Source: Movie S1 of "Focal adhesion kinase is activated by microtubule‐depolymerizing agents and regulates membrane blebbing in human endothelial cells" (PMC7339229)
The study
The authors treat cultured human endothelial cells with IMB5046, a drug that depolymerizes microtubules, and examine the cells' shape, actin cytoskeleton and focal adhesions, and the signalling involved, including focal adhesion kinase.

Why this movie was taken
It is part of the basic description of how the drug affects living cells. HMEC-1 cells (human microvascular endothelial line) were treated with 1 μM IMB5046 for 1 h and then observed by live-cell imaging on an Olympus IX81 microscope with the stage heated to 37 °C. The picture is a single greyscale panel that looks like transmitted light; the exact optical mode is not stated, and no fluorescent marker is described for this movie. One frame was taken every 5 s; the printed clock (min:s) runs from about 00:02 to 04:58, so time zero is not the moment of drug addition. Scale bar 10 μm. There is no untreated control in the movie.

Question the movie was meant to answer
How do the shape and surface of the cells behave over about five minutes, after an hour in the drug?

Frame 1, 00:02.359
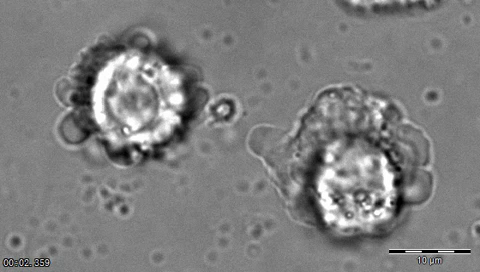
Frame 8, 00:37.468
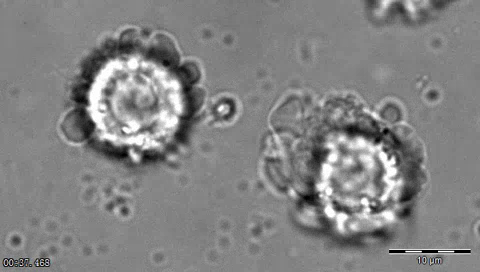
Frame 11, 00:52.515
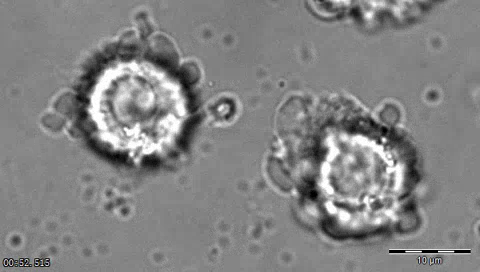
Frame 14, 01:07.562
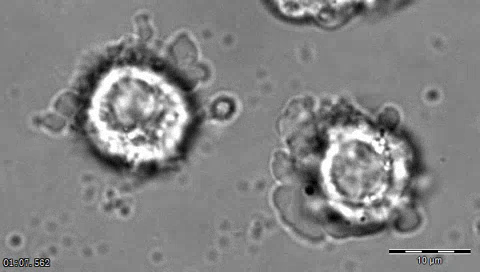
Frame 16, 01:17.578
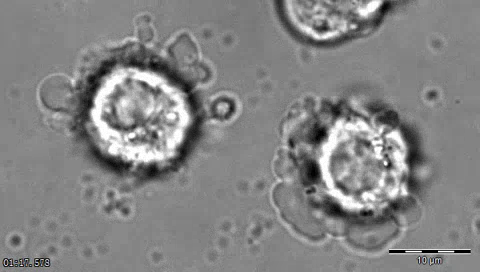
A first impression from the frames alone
The right cell's compact body follows a closed loop in the opposite phase to the lobed sector. Seen in frames (estimated by eye from the contact sheets): the body starts low in the cell, moves up by about 01:32-02:17, left by about 02:57, down by 03:28-04:08, then back to the lower right by 04:58. The loop spans roughly 6 µm sideways and 9 µm vertically, while nearby debris stays put. At most times the body lies opposite the lobes. The notes recorded these shifts as separate 1-1.5 µm steps with rolling or contraction as options. Inference: contents are squeezed away from each active bleb sector, or the cell's contents and lobes exchange places around a common centre, so the motion gives circulation with little net travel. This would be wasted motility in a weakly attached, unconfined cell.

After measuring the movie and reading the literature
Cell body circles once inside a blebbing cell
In one of two drug-treated blood-vessel cells, the dense cell body made about one counter-clockwise turn in five minutes while the cell as a whole hardly moved; whether the bulging side of the cell drives that turn was not shown.

After an hour without microtubules, the cells in this movie become divided into a compact, bright body and a thin, lobed part. The first reader proposed that the right cell's body follows a closed loop, opposite to the lobes, because contents are squeezed away from active blebs.

First, what did not hold. Whether bleb growth drives the body could not be tested, because my growth measure failed its control. A measure using only the outline shows no simultaneous opposition. The neighbouring cell makes no comparable loop and lacks the lobe lead. So the loop stands for one turn in 1 of 2 cells, and the squeezing mechanism is unproven.

The loop itself is real. Automatic and hand tracks agree: right, top, left, bottom and back towards the right, about 351° in 296 s, over 5-6 by 7-9 µm. Debris barely shifts and the outline centre wanders about 2 µm. None of 3000 random paths with the same velocity spectrum both enclosed as much and closed as well, though I tested a cell already picked by eye. The ends are 1.2-2.8 µm apart: one nearly closed turn, not a shown cycle.

The opposite phase is mostly geometry: with a frozen outline, the area away from the body is always exactly opposite. Beyond that, in the right cell the lobe direction turns about 390° the same way and leads by 25-40 s, but only when measured from the outline centre.

The body is not one fixed object. A smooth round region gives way to a granular sac while smooth material appears in the lobed part. Contents may cross the neck; nothing is labelled. Treated cells are tall, so rocking seen in projection may contribute.

The most likely reading, about even odds, is a rotating cortical instability. Figure 1B shows an actin-bright body beside an actin-poor lobed sector, but the paper also reports strong p-MLC2 in the cortex of blebs, so lobes are not simply passive. Movie S2, apparently the same two cells, shows both rounding after FAK inhibition; that says blebbing needs FAK, not that turning does. Weak attachment is not supported by the adhesion rings in Figures 2A and 5A.

The paper's text, Figures 1-5 and supplement text do not mention the turn. The nearest paper I opened reports Rho-dependent contractions after nocodazole; travelling contraction waves are known in blastomeres. What remains new is one tracked turn in one endothelial cell.

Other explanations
1. Geometry only, for the opposite phase (about 20%). An off-centre body in a fixed outline must lie opposite the remaining area. For: frozen-outline control -1.00; outline-only test finds no simultaneous opposition. Against: it gives zero lag, whereas the right cell has a lead in both halves, but that lead fails in the left cell. It does not explain why the body circles.

2. Rocking of a tall cell over a fixed adhesion ring, seen in projection with focus changes (about 20% as main cause; likely a contributor). For: height 16.6 µm, basal FAK and p-FAK rings, body contrast changing from ring to bright granules. Against: thin lobes also change sector. No z-stack exists to test it.

3. Chance wandering that returns (about 10%). For: one turn, 1 of 2 cells, cell chosen after viewing; area alone is reached by 5.9% of surrogates. Against: none of 3000 surrogates matched both area and closure.

4. Stage drift or tracking error (below 2%). Debris fixed; hand and automatic tracks agree.

5. 'Wasted motility in a weakly attached cell': not tested in the movie. Paper figures of other treated cells show a basal adhesion ring, and cRGD blocks blebbing, so attachment is remodelled rather than plainly absent.

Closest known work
Nearest opened: PMC2705188. Nocodazole makes detached NIH3T3 and suspension DT40 cells contract vigorously, through Rho/ROCK. Same: microtubule loss, rounded cells, Rho-dependent cortical contraction. Differs: not endothelial; mitotic cells contract at multiple random locations; its authors say these are not blebbing; no circulating body in the passages read. Left as new: one tracked turn of the body in one endothelial cell.

Its references name Pletjushkina 2001, 'Induction of cortical oscillations in spreading cells by depolymerization of microtubules', and Paluch 2005, 'Cortical actomyosin breakage triggers shape oscillations in cells and cell fragments' (titles only; not opened). By title these are closer in kind; leads, not tests.

PMC8982894 (passages): contraction waves travel around mouse blastomeres. Same: a disturbance circling a round cell. Differs: embryo cells, no drug, no body displacement in the passages read.

PMC2808253 (passages): nocodazole-treated T cells move by blebbing with frequent turning. Differs: migrating T cells, no loop.

PMC3989058, PMC4632591 (word-searched): no circus or rotating-bleb passage found. PMC11378911 (abstract only): excitable Rho dynamics. Circus movements of embryonic-cell blebs are recalled from memory; searches returned no open primary paper.

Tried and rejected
Low-threshold masks merged cells with debris; replaced. Bleb-growth angle failed its positive control. Lobe lead: robust over three radii and two tracks with the outline centre, not with the loop centre; present in both halves of the right cell but absent in the left; not reproduced at that lag by the outline-only measure. It is not claimed as cause and effect. Phase correlation on debris jumped when cells entered the patches; template matching on two clear patches was used, since two other landmarks failed the same matching. The left cell's body drops about 7 µm and rocks sideways; its lobe vector turned about -310°, nearly all in the first half when the body was central and lobe direction poorly defined.

